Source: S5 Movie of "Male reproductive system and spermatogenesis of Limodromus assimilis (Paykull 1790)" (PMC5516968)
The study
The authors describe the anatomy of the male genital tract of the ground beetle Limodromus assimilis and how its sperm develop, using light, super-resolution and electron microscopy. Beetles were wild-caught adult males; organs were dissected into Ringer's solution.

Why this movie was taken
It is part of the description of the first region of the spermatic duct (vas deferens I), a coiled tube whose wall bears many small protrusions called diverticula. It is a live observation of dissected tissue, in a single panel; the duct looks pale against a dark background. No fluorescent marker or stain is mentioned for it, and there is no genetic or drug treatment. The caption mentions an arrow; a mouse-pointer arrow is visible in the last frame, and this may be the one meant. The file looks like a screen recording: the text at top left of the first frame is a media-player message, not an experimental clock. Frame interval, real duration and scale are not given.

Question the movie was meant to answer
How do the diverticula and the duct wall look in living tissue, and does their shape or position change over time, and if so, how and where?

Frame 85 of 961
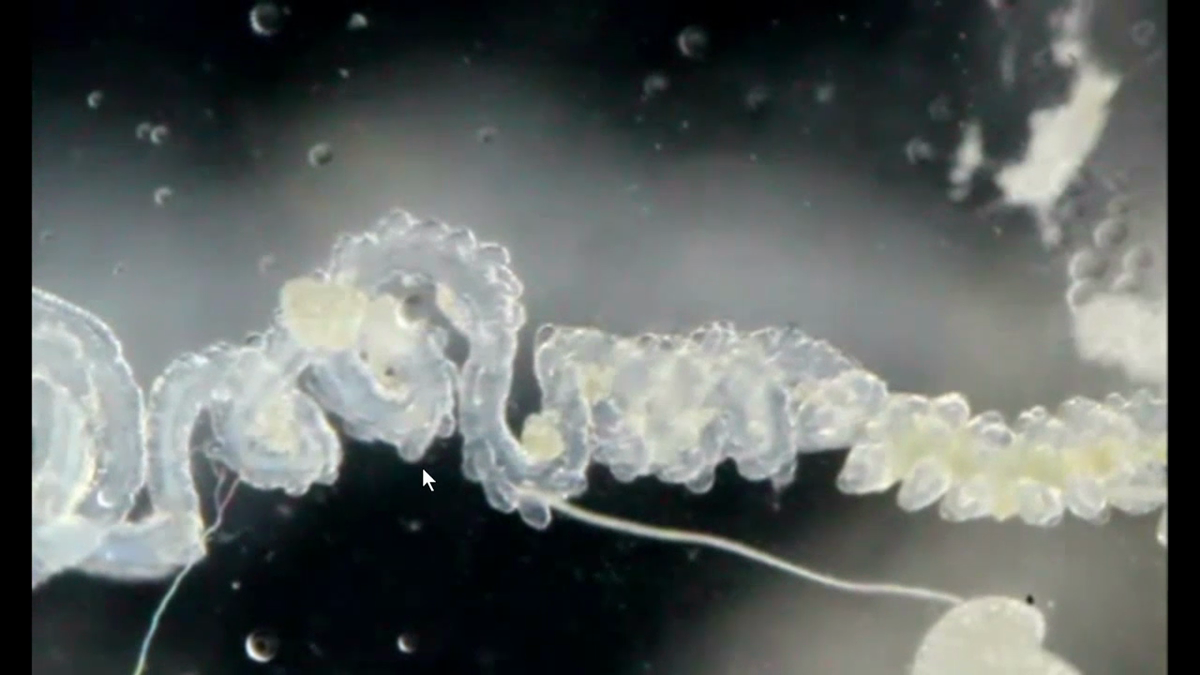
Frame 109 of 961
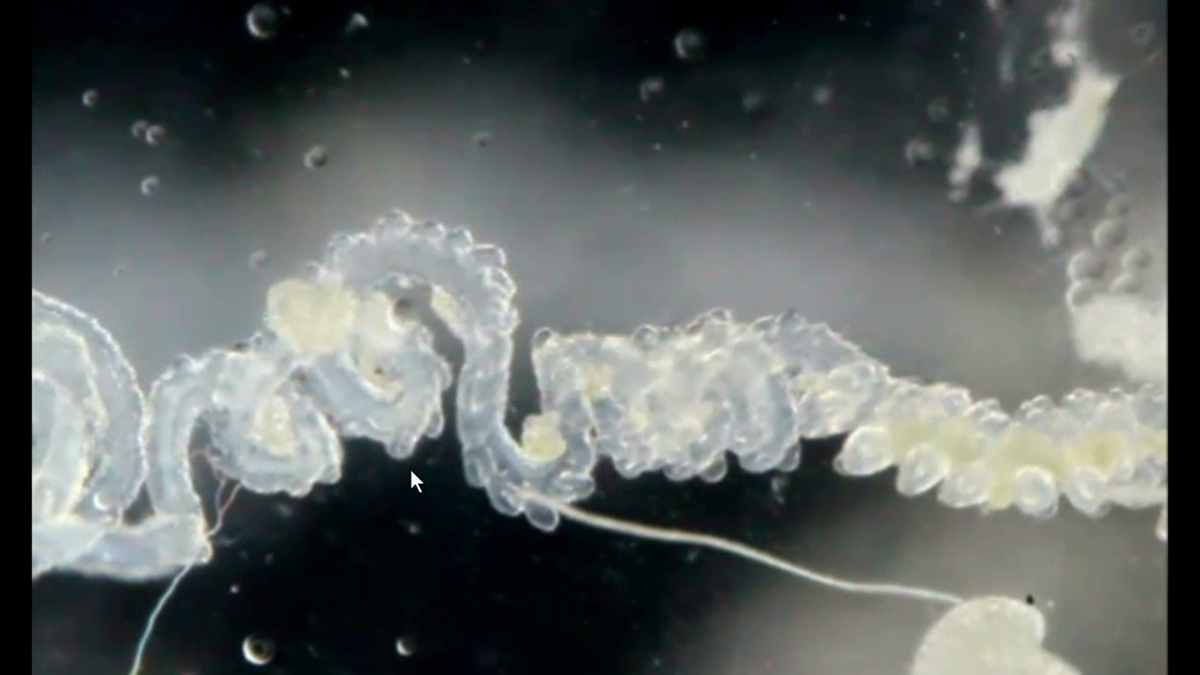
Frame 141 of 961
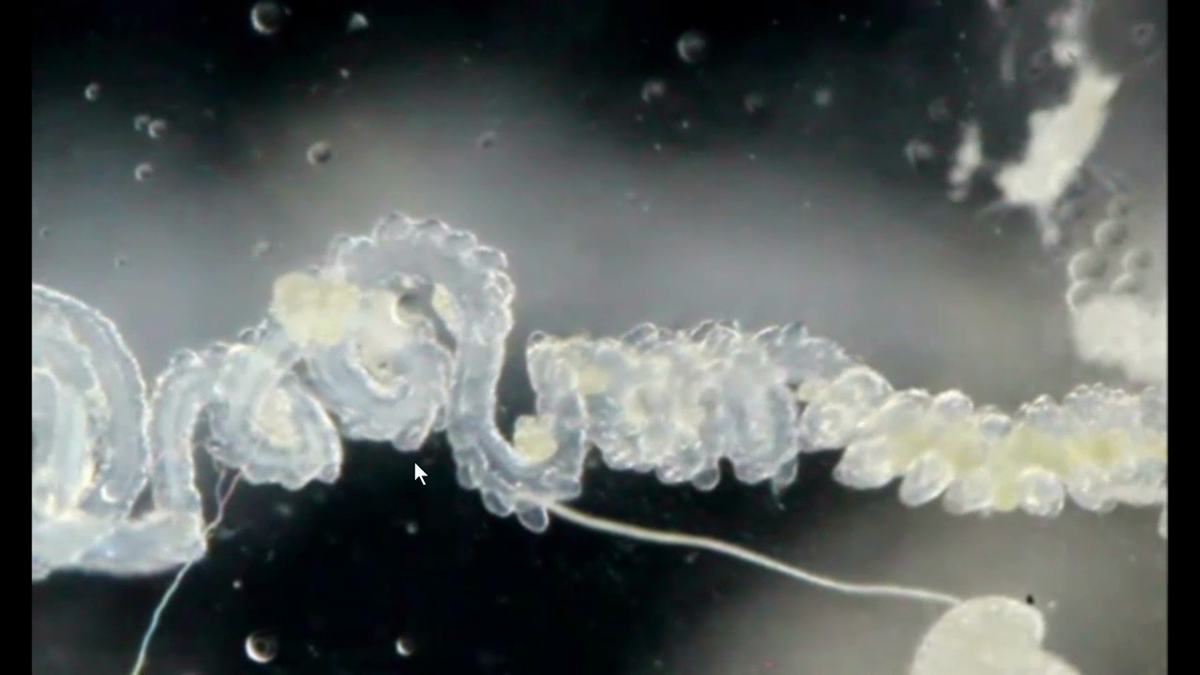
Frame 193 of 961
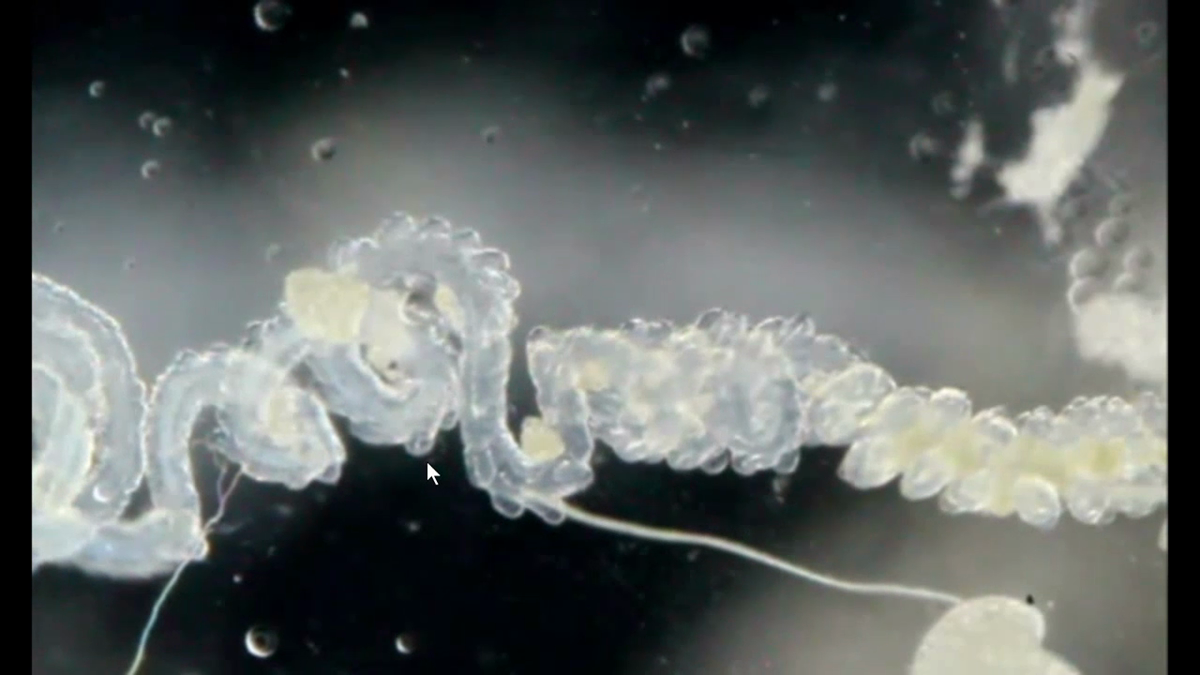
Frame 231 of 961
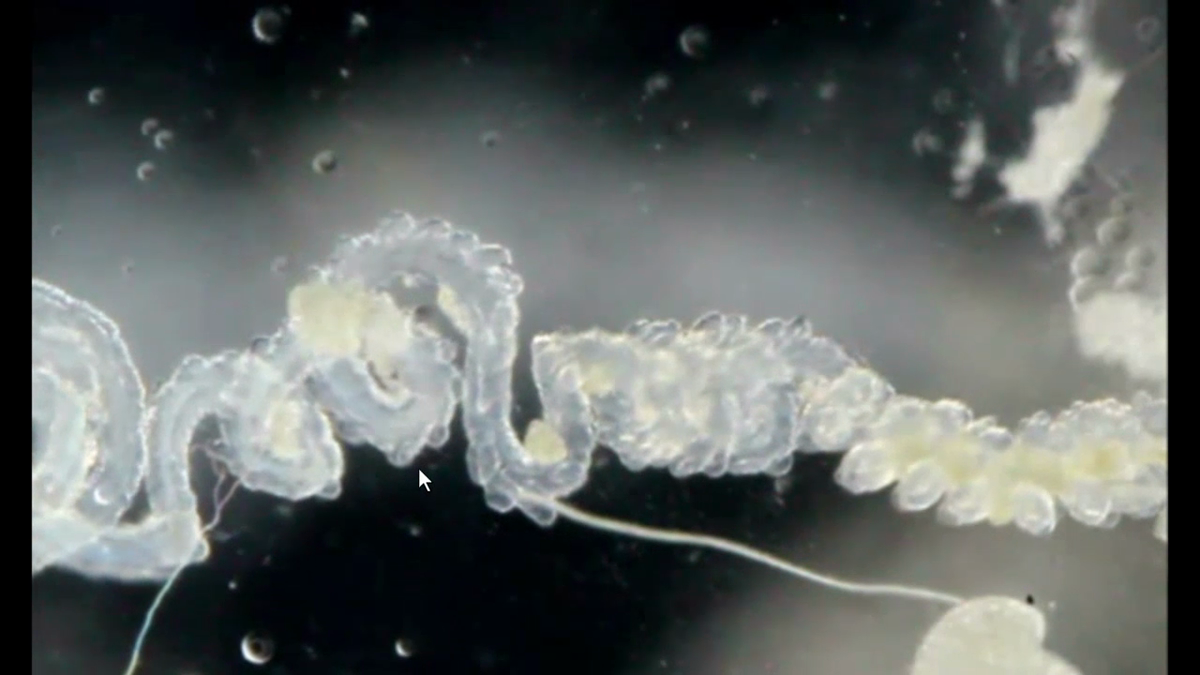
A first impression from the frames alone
Repeated, reversing lifts of the tight coil in a dissected duct. Seen: the coil lifts by frame 109, settles by 141, rises by 193, drops by 357 and rises again by 413, while the body at the thread's far end stays still. During the 357-413 lift, bubbles above the duct sink slightly, so a common current explains that lift poorly. Known: wall muscle has been described around the corresponding duct of another ground beetle, and isolated male ducts of a bug contract spontaneously. Inference: the wall of vas deferens I is probably still contracting after dissection, which would make it an active transport or mixing organ and not just a passive tube. The muscle itself is not visible.

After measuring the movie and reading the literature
Dissected beetle sperm duct keeps squirming
The coiled sperm duct of one dissected ground beetle lifts and drops several times while nearby tissue stays still, which fits, but does not by itself prove, the muscular contraction the authors already reported with this movie.

Sperm of this ground beetle pass through a long muscular spiral studded with pockets, where they are assembled into bundles. The first reader saw a tight coil of the dissected duct rise and fall and inferred that its wall still contracts.

What is not tested comes first. One duct was filmed, with no muscle blocker, fixed control or clock. I looked for narrowing of the duct and did not demonstrate it: near the coil, at x=960, thickness held at 124 +/- 4 px and was unrelated to height (r 0.00), and cross-sections show limbs shifting without obvious thinning. That negative is weak, since I had no known constriction to test the method on. No consistent travelling wave was found. The cause of the lifts is therefore inferred.

The movement itself is real. All 3 lifts named by the reader are there. Across the moving part of the movie 4 lifts exceed 8 px at the neck between coil and yellow stretch, or 7 if 3 px is enough; the still thread body gives none. The neck rises 17 px at 85-115, falls 21 by 165, rises 12 by 193, falls 22 at 333-381 and rises 21 by 415, while the thread body moves at most 0.3 px. Turning points are later than reported (165 not 141; 380 not 357). It is not the whole coil: the left part barely follows (r 0.13).

A common current is a poor account for the right coil, neck and near yellow stretch: bubbles and clump predict their vertical velocity no better than time-shifted data (R2 0.18-0.21, p 0.47-0.61). One weak link counts the other way, the near yellow stretch with the right-hand bubbles (r 0.36, p 0.03 uncorrected). On the left, the loops and arch do move with the bubbles (R2 0.61-0.70), and a current is not excluded there. The coil also bends, leaving 2.4-3.9 px after the best rigid fit in 4 of 4 intervals, against 0.2-0.6 px in rigid objects. Contraction in the filmed loops is most likely (about 70%), a pull from contraction elsewhere next (about 20%).

None of this is new as biology. The source paper labels the muscle (Fig 4C), shows differently contracted diverticula (Fig 4B), cites this movie for rhythmic contraction with lumen reduction, describes peristaltic transport and discusses its role. The caption is 'Diverticula contraction (arrow)'. In the bug Rhodnius several isolated male ducts contract spontaneously, though the passages read do not list the vas deferens. What is left is a small measurement: a segment of one duct moving nearly in phase.

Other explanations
1. Passive tug by contraction elsewhere, including beyond the right frame edge: about 20%. For: no thickness change at x=960, and near-simultaneous motion largest at the neck. Against: amplitude falls towards the right edge (rms 0.9 at yelC, 2.3 at neck) and the coil bends.

2. Bath current or stage motion: about 5% for the right coil. For: bubbles and clump share a drift; the near yellow stretch is weakly correlated with the right-hand bubble group (r 0.36, p 0.03 uncorrected, others p 0.06-0.13); left loops and arch do move with bubbles (R2 0.61, 0.70; p below 0.01), so there a current is NOT excluded. Against: R2 at null level in 4 of 4 tested regions of coil, neck and near yellow stretch; still thread body.

3. Settling after handling or sperm beating inside: about 4% together. Against: repeated reversal; S6 bundles move but lifting a coil is unlikely (inference).

4. Recording artefact: under 1%. Thread body still; frozen end still.

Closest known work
PMC5516968 (opened, source): same movie; muscle, rhythmic contraction, peristalsis. Left as new: only the tracking of segment-level lifts. PMC10146185 (opened, passages): Rhodnius prolixus; circular muscle around the vas deferens; spontaneous in-vitro contractions of seminal vesicle, transparent accessory gland and ejaculatory duct at about 5-6 per minute; the vas deferens is not listed among them in the passages read. PMC11594339 (opened, passages): Carabus lefebvrei deferent duct with basal muscle layer; no contraction passage found. P. nigrita diverticulum contraction known only through citation 26 of the source paper.

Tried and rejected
Fixed templates on the coil failed as it deformed; x clipped at the right edge. First edge detector locked on the background; replaced in a check, where columns 980-1040 still fail and were not used. Search for a constriction: not demonstrated. One limb-edge measurement at row 440 failed (jumps between 490 and 563). Search for a travelling wave: lags of 2-4 frames, order of peaks not consistent. Flow underestimates bubble motion (slope 0.76-0.90), so bubbles were tracked by template. My earlier 'seven lifts' and 'whole coil' were too wide and are narrowed here. The thickness and row-kymograph tests had no positive control of a known constriction, so their negative is weak.

